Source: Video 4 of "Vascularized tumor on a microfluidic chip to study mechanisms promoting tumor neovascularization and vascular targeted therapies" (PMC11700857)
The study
The authors co-culture human umbilical vein endothelial cells (EC) with spheroids of patient-derived metastatic renal cell carcinoma (mRCC) in a collagen matrix on a perfused two-channel microfluidic chip, and use it to study tumor vessel formation and vascular targeted therapy.

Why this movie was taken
Fluorescein (green) stands in for a small-molecule drug. It is perfused at 0.001 g/mL in regular EC medium through the lower channel (channels about 100 µm wide, 1 µL/min) with the upper port closed. This is the wash-in phase, at culture day 5; a companion movie covers wash-out. The legend gives EC as red (RFP) and the mRCC spheroid as grey (white light), but the frames supplied look essentially green and black. Spinning disc confocal, single panel. The printed clock runs from 6 to 88 min, roughly 1 min per distinct frame (inferred); many frames are repeats. No scale bar is visible. Whether the EC are wild type or PSMA-overexpressing is not stated for this movie.

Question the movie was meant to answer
How does a small fluorescent molecule supplied through one channel distribute over time in the chip, including the matrix and the spheroid?

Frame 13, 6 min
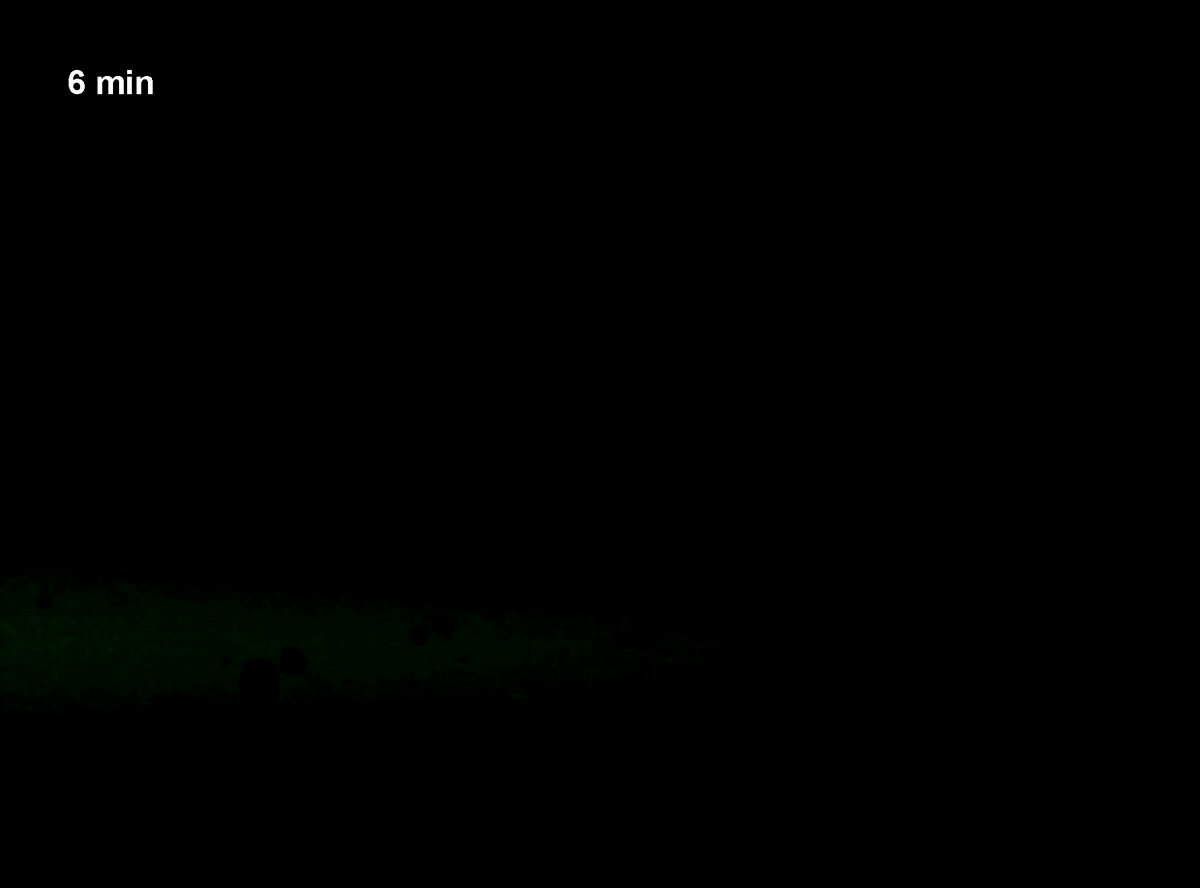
The chip is a small tumor-vessel model: endothelial cells and a patient-derived renal carcinoma spheroid share a collagen matrix fed by two perfusion channels. Flow carries solutes along a channel. They then cross any endothelial lining, mainly between cells if they are small and hydrophilic, and spread through the porous collagen by diffusion and any pressure-driven seepage. Fluorescein (about 330 Da) stands in for a small drug, so its signal reports where such a molecule could reach. With the upper port closed, the lower channel is the only supply, and the test is how far and how evenly dye reaches the matrix and spheroid.

Delivery has only just begun at 6 min: almost no fluorescein is detectable for the first 4 min, and its tip then crosses about a quarter of the field by 5 min and half by 6 min. The faint band is strongest at one end and tapers, as expected for dye entering from that end, probably in the lower channel. A few rounded bodies in the band exclude dye; they could be cells, clumps or bubbles. No signal is detectable in the surrounding matrix, and neither endothelium nor spheroid can be identified. At 1 µL/min, bulk flow through a channel this narrow should cross the field within seconds, so a tip that needs minutes suggests slow local flow or an inlet concentration that rises gradually.

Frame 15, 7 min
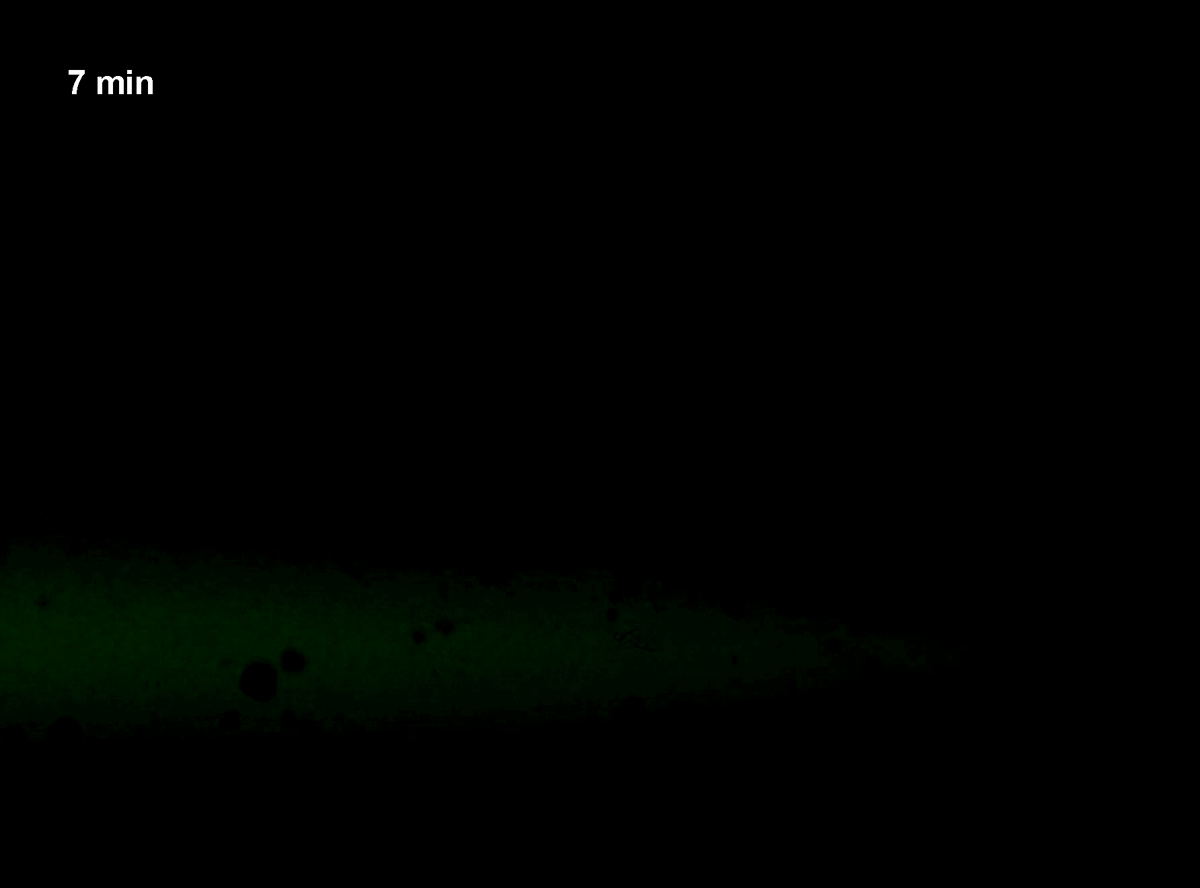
Fluorescein is still loading into the supply path: within a minute its signal has about doubled near the entry end and risen nearly fourfold midway along, and the tapered tip has moved from half to about three quarters of the way across. The tip advanced one and a half to two band widths, so if the band is about one channel wide it covered 150 to 200 µm, at least five hundredfold slower than the nominal flow and close to what fluorescein can diffuse in a minute. Stagnant or very slow fluid, or a gradually rising inlet concentration, therefore fits better than a sharp plug of dye. Part of the advance may simply be faint dye crossing the detection limit.

Dye is strongest along the axis and fades toward the sides, as expected in a rounded lumen or faster midstream flow. The band looks wider, but this could be brighter margins rather than escape into collagen; no matrix signal is detectable beyond it. The dye-excluding bodies have stayed in place, favouring attached cells or trapped bubbles over drifting ones, and more now stand out along the margin.

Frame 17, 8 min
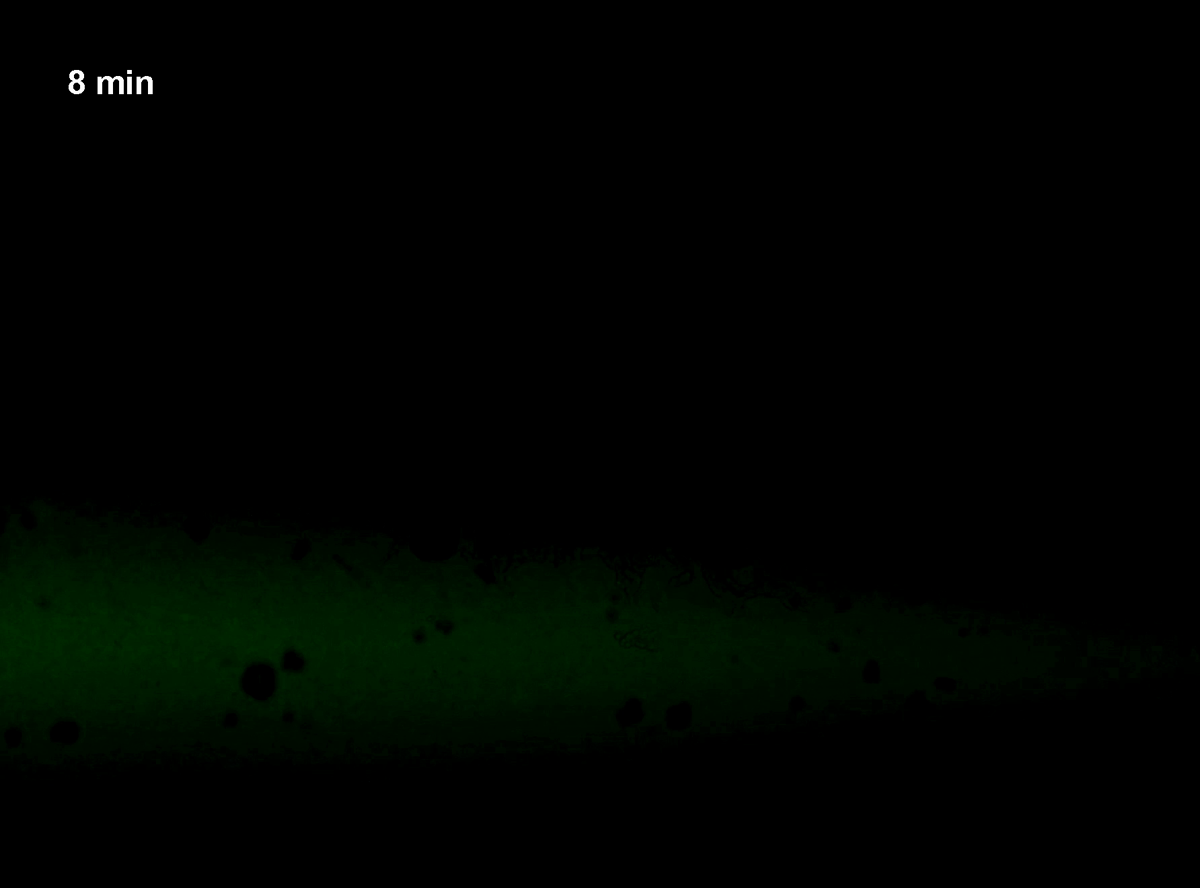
Fluorescein is now spreading sideways as well as downstream. The detectable band has widened by about 40% near the entry end, equally on both sides, while its tip has reached almost the far edge of the field and its axis has brightened by about a third near the entry and two thirds midway. Neither margin stops at a sharp, fixed boundary, so dye may be diffusing into the surrounding collagen, although brightening of dim channel edges or out-of-focus light could look the same. The similar spread on both sides gives no sign of strong seepage toward the closed upper channel.

The dye-excluding bodies near the axis have held their positions, and newly lit margins reveal more, including one thin, elongated shadow. That shape fits a stretched cell better than a bubble; these are probably cells attached or embedded there, with membranes that exclude anionic fluorescein.

The band's width now looks unreliable as a channel ruler, so my earlier distance estimate for the tip's advance is less secure.

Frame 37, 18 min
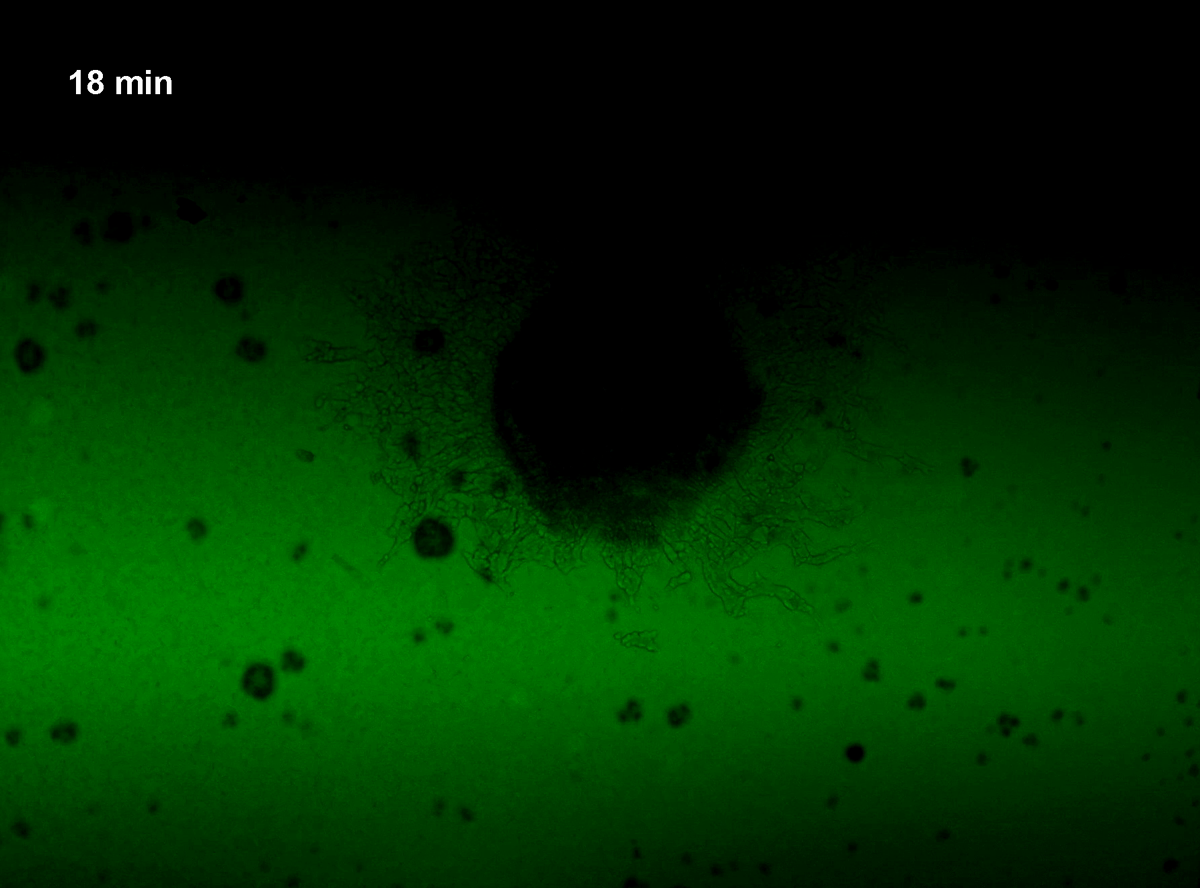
Fluorescein has now moved well beyond its supply band into the surrounding matrix, bathing most of the spheroid's surroundings. Its spread was not steady. Until about 14 min the front advanced gradually and similarly on both sides of the band; between 15 and 16 min it leapt forward at two to three times that pace on the spheroid side, then slowed again. Collagen on the opposite side brightened far less in that minute, so brighter illumination or a gap in the recording cannot explain the leap. A pulse of seepage from the supply side toward the upper channel fits best; its cause is not visible. Spread is now clearly greater toward the spheroid, so my earlier finding of no directional bias no longer holds.

The spheroid stays dark while dye passes around it. Packed cells leave little extracellular space and exclude anionic dye, though dense tissue may also block light. Faint signal at its near pole could be early penetration or overlying dye. Branched strands radiate into the collagen, probably invading tumor cells or endothelial sprouts. Some reach the brightest zone, and fixed dark bodies are scattered throughout, so calling that band a channel lumen is doubtful; many bodies are probably gel-embedded cells.

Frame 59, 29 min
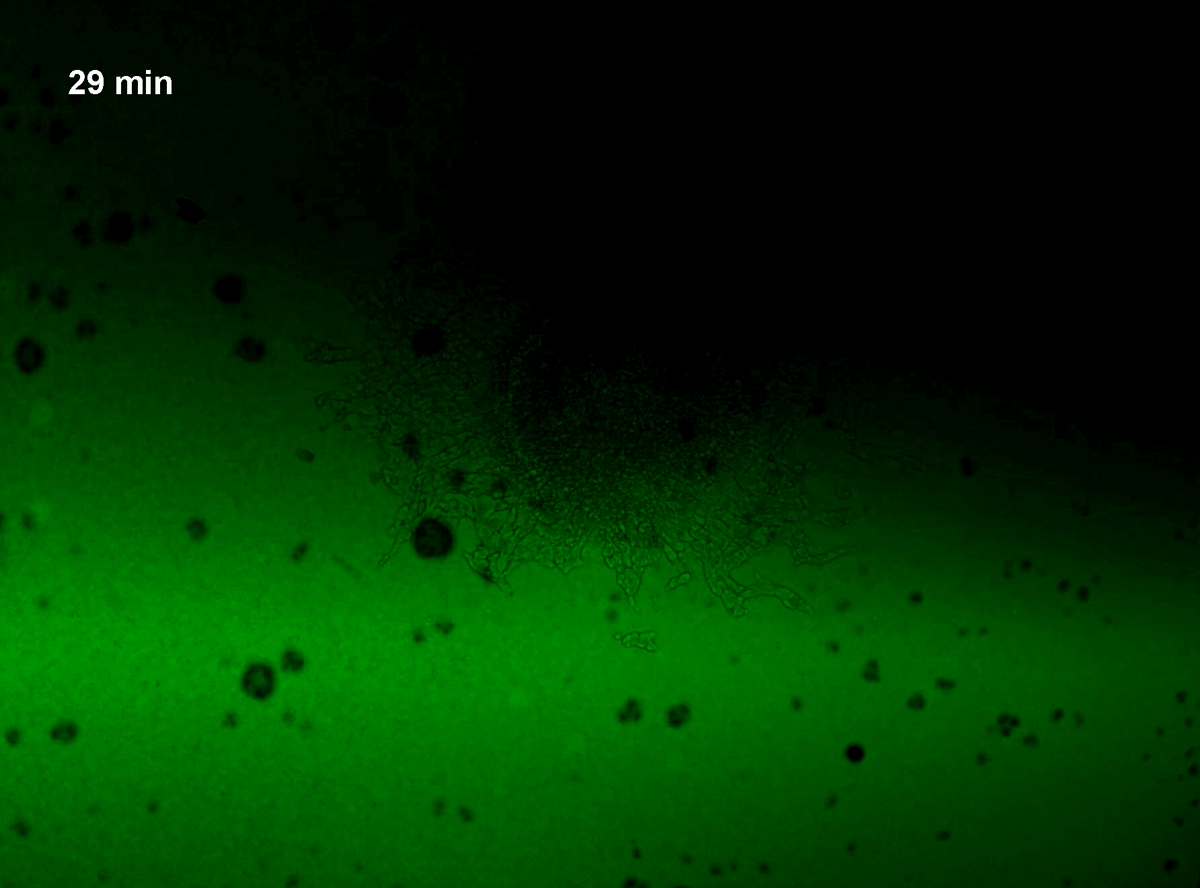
Dye-poor fluid is probably now sweeping fluorescein back across the matrix, away from the upper channel. Dye kept spreading until about 22 to 24 min downstream and 27 min upstream. By 29 min its detectable edge had withdrawn by about one spheroid diameter on the downstream side; upstream it mainly dimmed. At the same time collagen on the opposite side of the supply band brightened and the band's peak shifted slightly that way downstream, so the dye was displaced as well as lost. The band stayed bright upstream but dimmed by about a fifth downstream. Diffusion from a sustained source cannot move a whole profile sideways like this, and photobleaching would not brighten one side. Upstream, loss was greatest level with the spheroid's far pole and negligible further out, so the fluid probably enters there, perhaps from the upper channel. Closing its port evidently did not hold the gel's fluid still; the cause is not visible.

The spheroid's near half now carries grainy signal where it was black, and it kept brightening even as nearby matrix dimmed, while the far half lost its faint signal. Dye has probably entered the spaces between tumor cells, where dense packing would slow washout, although dye above or below could contribute. This weakens my suggestion that dense tissue simply blocks light. The strands and gel-embedded bodies stay put, so fluid moved, not tissue.

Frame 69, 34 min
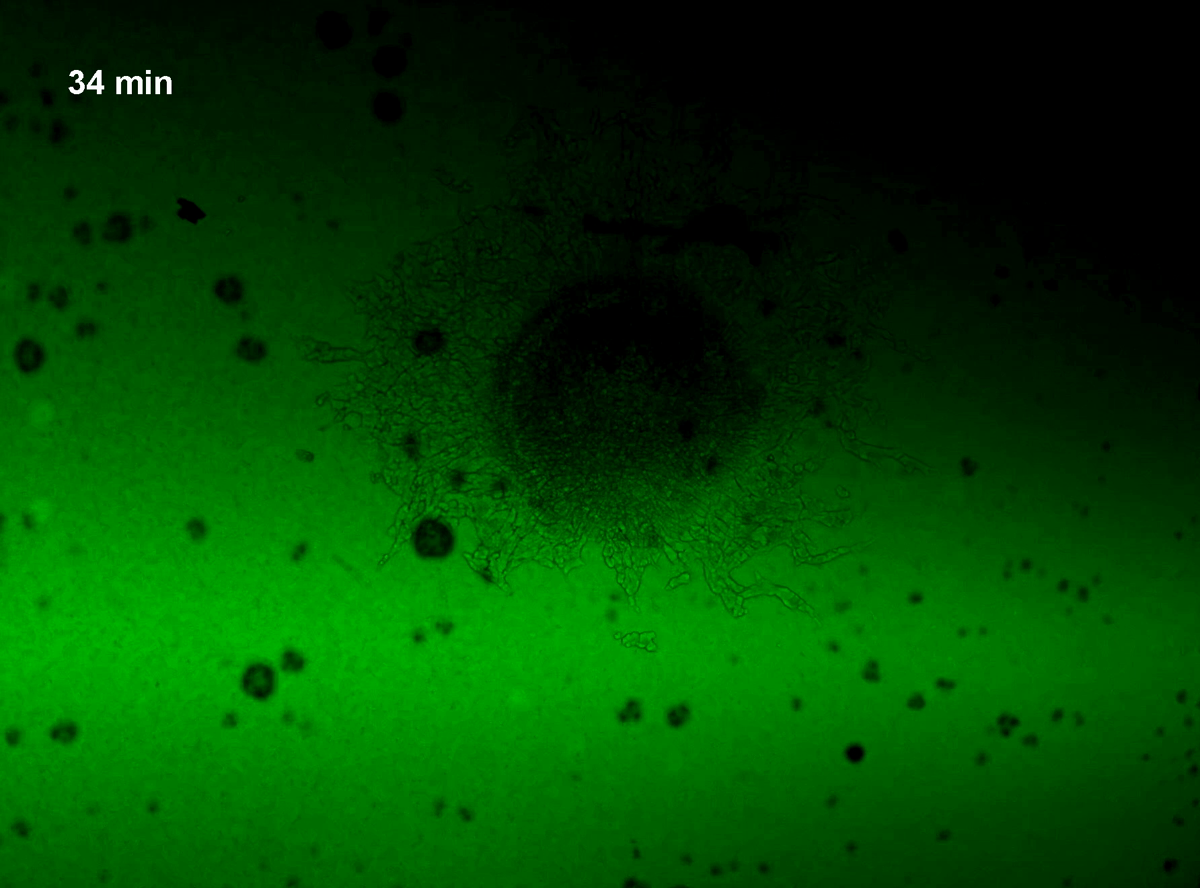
Fluorescein is refilling the matrix it had lost, so the retreat was a temporary disturbance. Beside the spheroid's downstream flank, the detectable front barely moved at first, then advanced fastest around 31 to 33 min and was slowing by 34 min, having gained over half a spheroid diameter. The supply band brightened by about a fifth upstream and by nearly half downstream, so renewed delivery along the band contributes as well as an easing of the opposing seepage, which lets diffusion or reversed flow carry dye back. Collagen on the opposite side of the band did not give its dye up again but brightened slightly. Residual dye rising past the detection limit could exaggerate the speed. Upstream matrix still leads.

The spheroid again stands out as a dark body ringed by dyed collagen, its far half almost black and its near half still grainy and somewhat brighter. That gradient agrees with slow entry from the supplied side, but refraction by cells may create some of the grain, so penetration remains unproven. The blurred outline at 29 min probably reflected loss of surrounding dye more than filling of the spheroid. Returning dye again outlines strands on the far side, suggesting outgrowth around most of the spheroid, not new growth.

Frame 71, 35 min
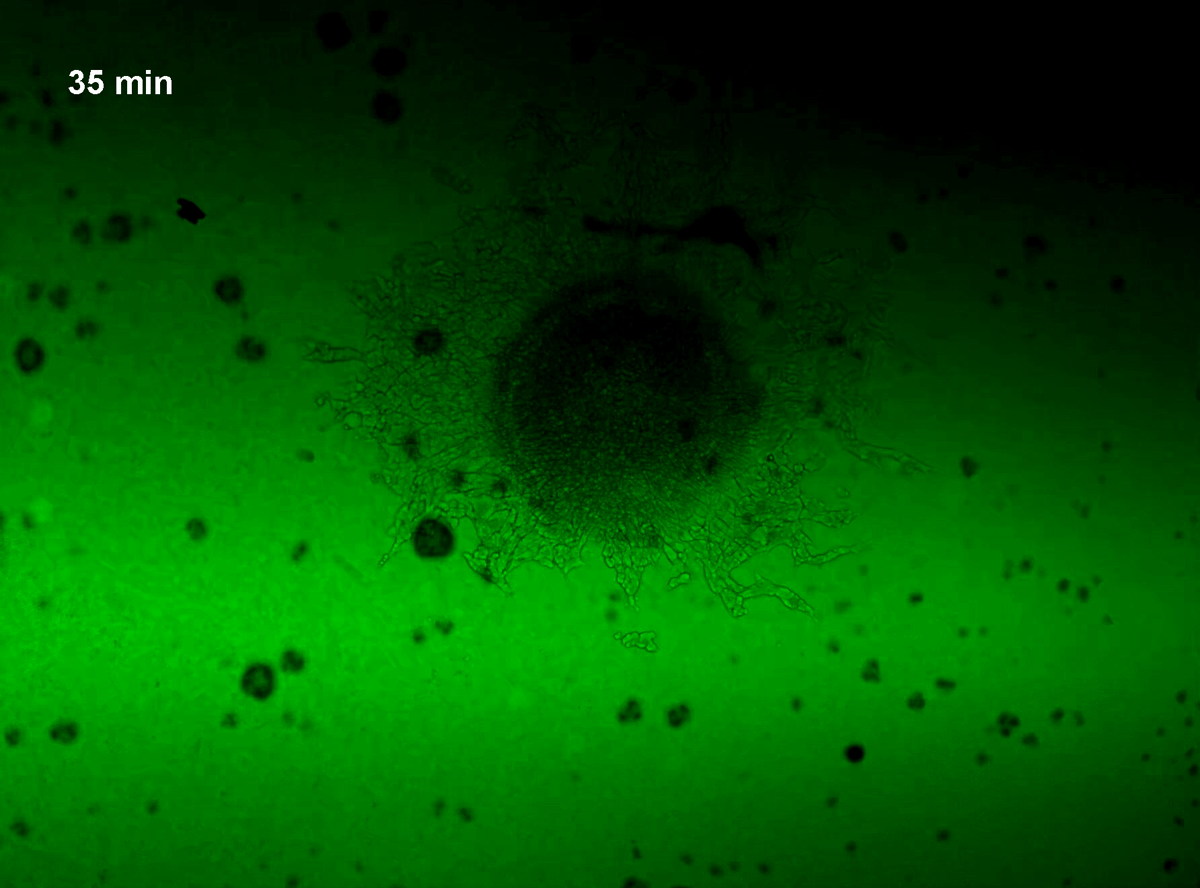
A sudden pulse of fluorescein is being pushed across the gel toward the upper channel, the largest one-minute change so far. Matrix beside the spheroid's downstream flank and further downstream brightens by roughly half or more, upstream flank collagen by about a quarter, and the supply band by less than a fifth, while collagen on the opposite side of the band hardly changes. That one-sidedness argues against brighter illumination or lost recording time and for a burst of seepage from the supply side, with diffusion contributing. It repeats the leap at 15 to 16 min, and it makes my earlier note that refilling was slowing premature. The detectable front advanced by about a quarter of a spheroid diameter beside the downstream flank and by nearly half further downstream.

The spheroid's far half remains almost black although dyed matrix now surrounds more of it, so exchange with the packed tissue probably lags behind exchange through collagen. Its near half brightens only modestly, leaving penetration unproven. The dark bodies appearing downstream, some faintly present a minute earlier, are probably fixed gel-embedded cells silhouetted by arriving dye. The invading strands hold their shapes, so solute moved rather than tissue.

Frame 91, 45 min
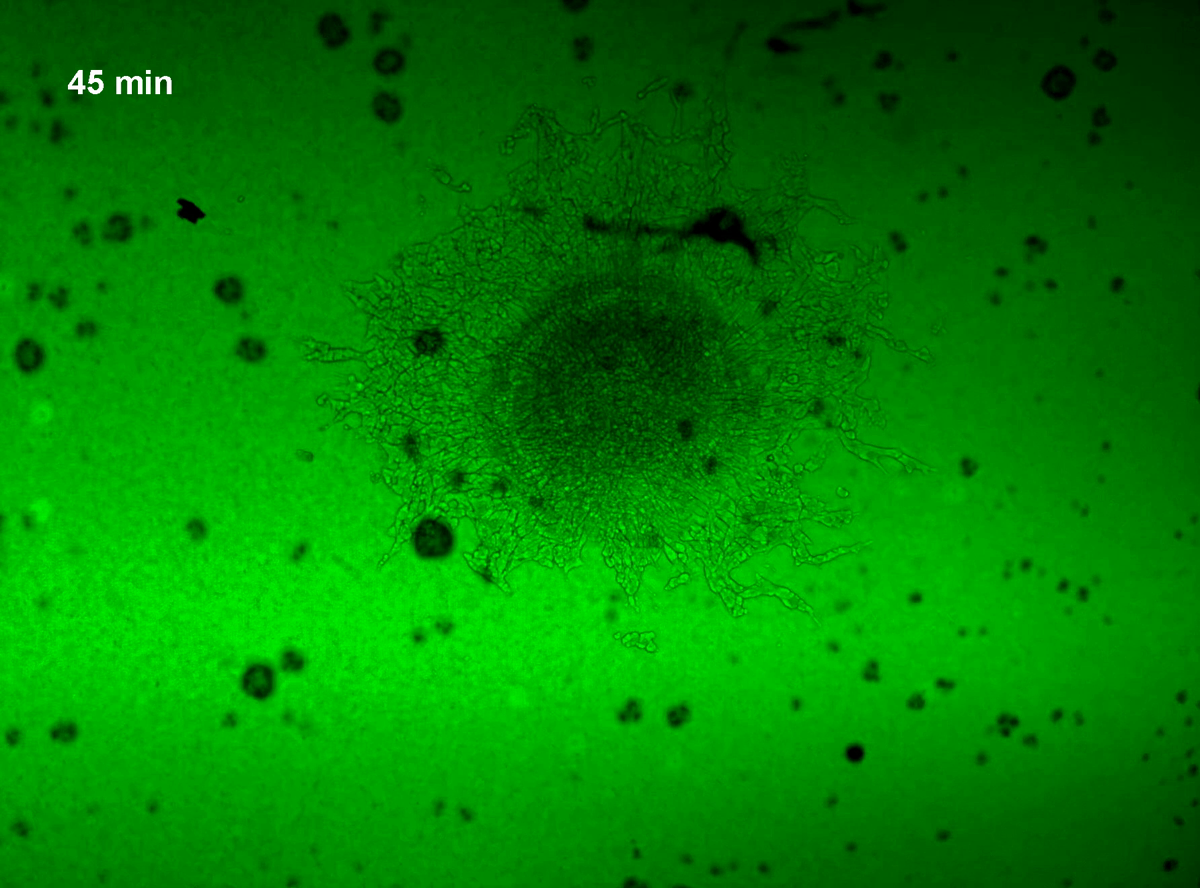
Fluorescein is now working into the spheroid itself, after filling nearly all the visible matrix around it. The dark collagen toward the upper, downstream side gained detectable dye within about five minutes. Brightening then slowed and became more even, though the supply band still leads. The opposing seepage has evidently stopped dominating, leaving diffusion, perhaps with slow forward seepage, to level the gradient.

The spheroid lags behind: its far half has risen from almost black to dim, and its near half now approaches the brightness of nearby matrix. This gradual rise strengthens the case for penetration between tumor cells, which I had called unproven, although dye above or below could add to it. The remaining darkness probably reflects tight packing and dye exclusion by cells; an acidic core could also dim fluorescein.

Arriving dye now outlines strands around the whole spheroid, supporting all-round outgrowth. They and the gel-embedded bodies hold position, with no visible growth or retraction.

